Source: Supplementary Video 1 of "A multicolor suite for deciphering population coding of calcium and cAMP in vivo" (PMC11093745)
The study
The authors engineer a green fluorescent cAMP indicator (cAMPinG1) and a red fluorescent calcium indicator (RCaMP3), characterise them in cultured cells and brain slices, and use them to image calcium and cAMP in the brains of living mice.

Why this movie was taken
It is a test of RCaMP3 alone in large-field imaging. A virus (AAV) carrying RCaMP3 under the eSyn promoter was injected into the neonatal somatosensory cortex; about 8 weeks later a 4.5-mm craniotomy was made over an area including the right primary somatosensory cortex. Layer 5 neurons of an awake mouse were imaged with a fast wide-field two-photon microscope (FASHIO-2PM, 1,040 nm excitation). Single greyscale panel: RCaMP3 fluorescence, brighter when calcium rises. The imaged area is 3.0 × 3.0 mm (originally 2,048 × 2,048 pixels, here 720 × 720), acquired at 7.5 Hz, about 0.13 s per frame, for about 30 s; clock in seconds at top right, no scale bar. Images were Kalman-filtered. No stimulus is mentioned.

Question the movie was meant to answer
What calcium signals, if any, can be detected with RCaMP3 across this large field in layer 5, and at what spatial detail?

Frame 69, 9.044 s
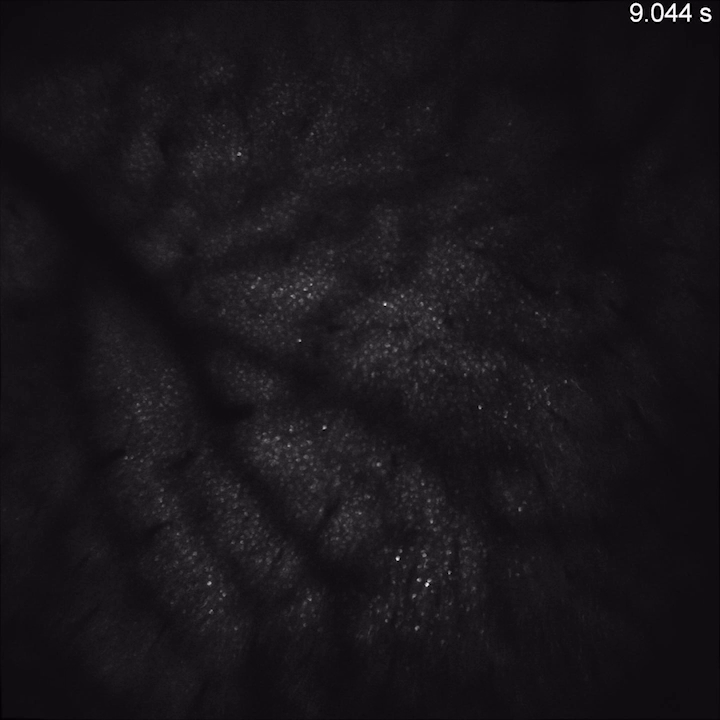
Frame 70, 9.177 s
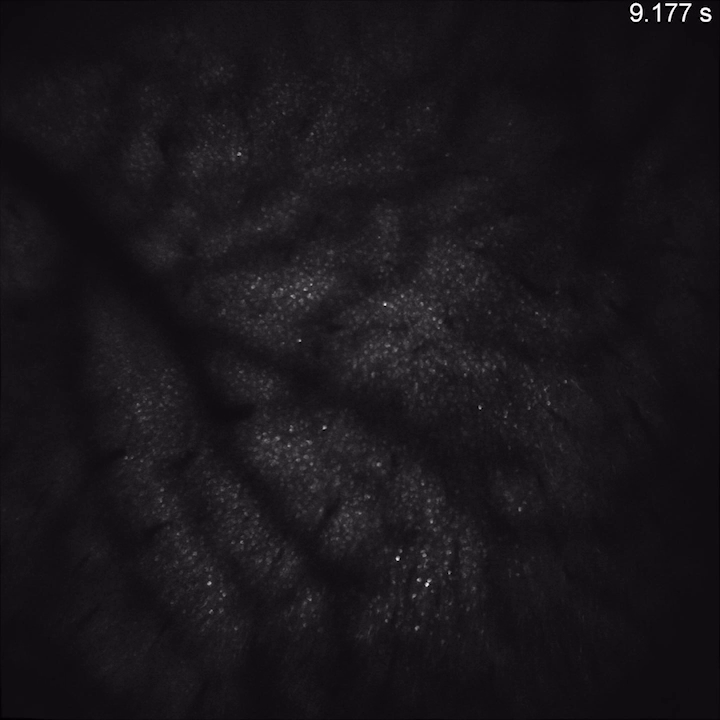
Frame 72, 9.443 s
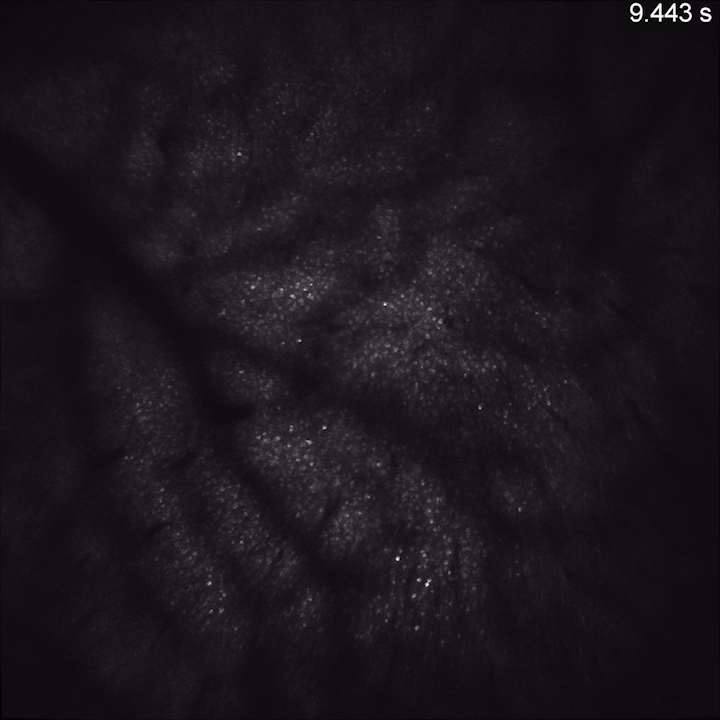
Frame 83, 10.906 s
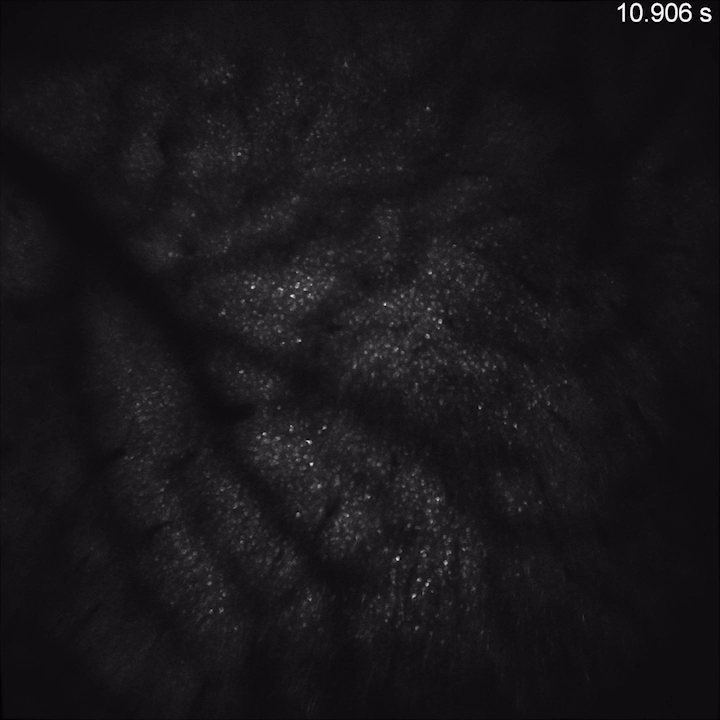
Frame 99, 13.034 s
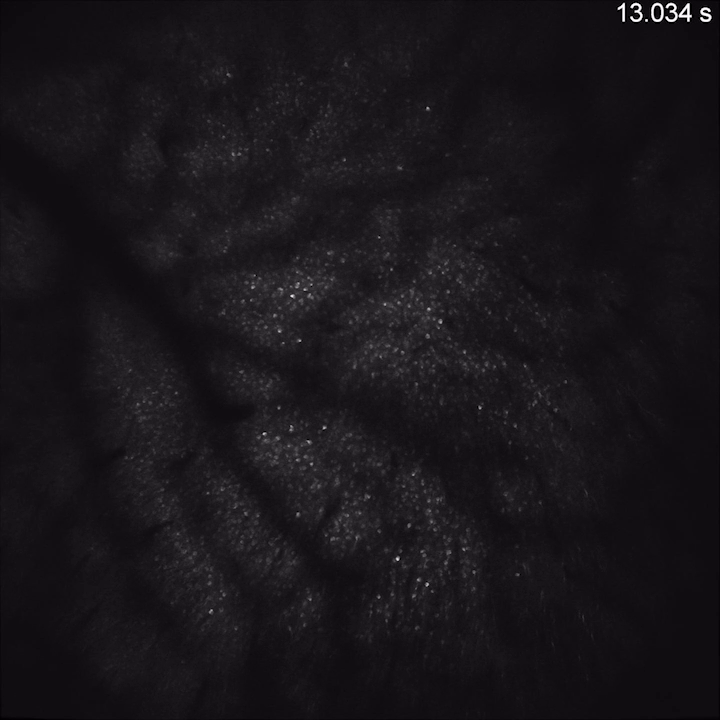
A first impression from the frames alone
Three spontaneous layer 5 population events stop near one large vessel, although cells beyond it still signal. Most labelled neurons on the near side brighten together from about 9.2, 17.0 and 22.7 s, while the far side stays near its resting level at each onset. Far-side neurons are not dead or unlabelled: single somata there emerge near 20 s and again late in the third event. Uniform lighting or detector drift does not fit a one-sided rise followed by a slower fall. A functional border (another cortical area or body representation) is a plausible inference. Weaker expression, a different depth in curved cortex, or optical shading by the vessel could mimic it. A border that recurs across events would matter because arousal-linked drive is usually thought of as broad.

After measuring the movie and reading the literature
Three spontaneous cortical bursts stop at one border
In one awake mouse, three spontaneous bursts in deep-layer cortical neurons faded out across the same 0.2-0.3 mm zone beside a large blood vessel, which looks like a border between two cortical territories and not a shadow of the vessel, although no area map was made to prove it.

What cannot be shown comes first. No area map, behaviour record, second depth or second mouse exists, so which territories meet here, and what drives the bursts, is untested.

What is seen is solid for this one movie. Layer 5 neurons over most of a 3-mm field brighten together three times in 30 s with no reported stimulus, and in 3 of 3 bursts the cells in a lower-left territory of about 1.4 mm2 largely do not join. With that territory drawn from the first burst only, 21, 14 and 71 of its 569 cells rose in the three bursts, against 632, 390 and 1,138 of 2,404 outside. None inside joined all three; 172 outside did. The gap held in all five baseline-brightness bins. K-means with no position information found the same division. Repeated frames and lateral drift are not the cause.

Two parts of the first reading need narrowing. The large vessel is a neighbour of the border: the border lies within about 160 um of it along the middle rows and goes on past its visible end, while 84 rim cells and 20 cells of an upper patch beyond the vessel join the bursts, weakly for the rim in the second one. And the border is a transition 219-334 um wide, not a clean line; 12% of inside cells rise in the third burst.

A functional border is the best explanation, about 75%. Shading and weak expression fit poorly. A tilted plane entering another sublayer (about 15%) remains open; soma width and spacing match across the border and a step beats a gradient in 3 of 3 bursts, but these are weak depth tests. Small image shifts near two of the three onsets hint at movement and no more.

I withdraw any strong claim that the far side runs an opposite schedule. It has one modest rise near frame 105, barely over a sliding-window null; the inverse-map correlation also appears in one control window (r=-0.76); and the two mean traces are unrelated once the shared dips are removed (r=-0.01).

The source paper shows the field and 12 traces (Fig. 3p) and a L2/3 counterpart (Extended Data Fig. 5) but reports no burst or border. Area-confined activity is known; the nearest paper opened, PMC13537763, found k-means boundaries close to mapped areas in a field this size in L2/3. What is left is a layer 5, cell-counted, spontaneous example without a map: ordinary in kind, of modest interest.

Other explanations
Different sublayer or cell class because the plane tilts through curved cortex (~15%): not excluded. For: the transition is 0.2-0.3 mm wide. Against: matched soma width and spacing, a step fits better than a gradient. Imaging a second depth would settle it.
Vessel shading as sole cause (~3%): shading cancels in dF/F except for background; rim and NW patch beyond the vessel respond.
Weak expression or dim cells (~3%): against it, 5 of 5 brightness bins.
Motion, focus, detector or lamp change (~2% for the bursts): would not give one-sided soma-level rises. Likely for the dips at ~151 and ~219 and possibly for the far rebound near 160.
Suppression of the far side by the near side (~2%): far medians in E1-E3 are -0.013, -0.023 and +0.02, i.e. little change.

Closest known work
Nearest: PMC13537763 (opened). Two-photon 3 x 3 mm field, L2/3, GCaMP6s, task and passive viewing: neuropil fluctuations are often localized to areas, and k-means cluster boundaries approximately match mapped area borders. Same: field size, area-confined fluctuation, border from k-means. Left as new here: layer 5, RCaMP3, spontaneous bursts, soma counts across the border, in somatosensory-region cortex; but without the area map that paper has.
PMC5328594 (opened): spontaneous one-photon maps linked to barrel-cortex spikes are area-specific.
PMC4909937 (opened): spontaneous correlation maps in awake mice separate barrel, hindlimb and visual networks; one-photon.
PMC11136495 (opened): cell-resolution pan-cortical imaging, heterogeneous relation to spontaneous movement and arousal.
PMC9991922 (opened): area-localized activity by pyramidal type, decision task.
PMC8599611 (opened): no match to the terms searched. PMC6608481 could not be opened.

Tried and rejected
Vessel as the border: rejected by rim and NW patch. Razor-sharp border: rejected; width 219-334 um. Earlier straight-line sigmoid fits across the vessel were unstable and are not used. 'Opposite schedule' of the far side: narrowed. The inverse map correlation in the SW box (r=-0.92, FarE vs E1) partly reflects the near side's decay from E1, and a control window with no burst (ctlB) also gives r=-0.76, so it is not specific to events; a second control (ctlA) gives -0.13. The two sides' mean traces correlate +0.18 overall and -0.01 with the dips removed, i.e. unrelated and not opposed; with the vessel line as divider they correlate +0.36. Far dips as an aftermath of near bursts: none follows E1. Supplementary Video 2 as negative control: uninformative, one component holds 95-97% of variance. Duplicate frames and lateral motion: none of consequence.

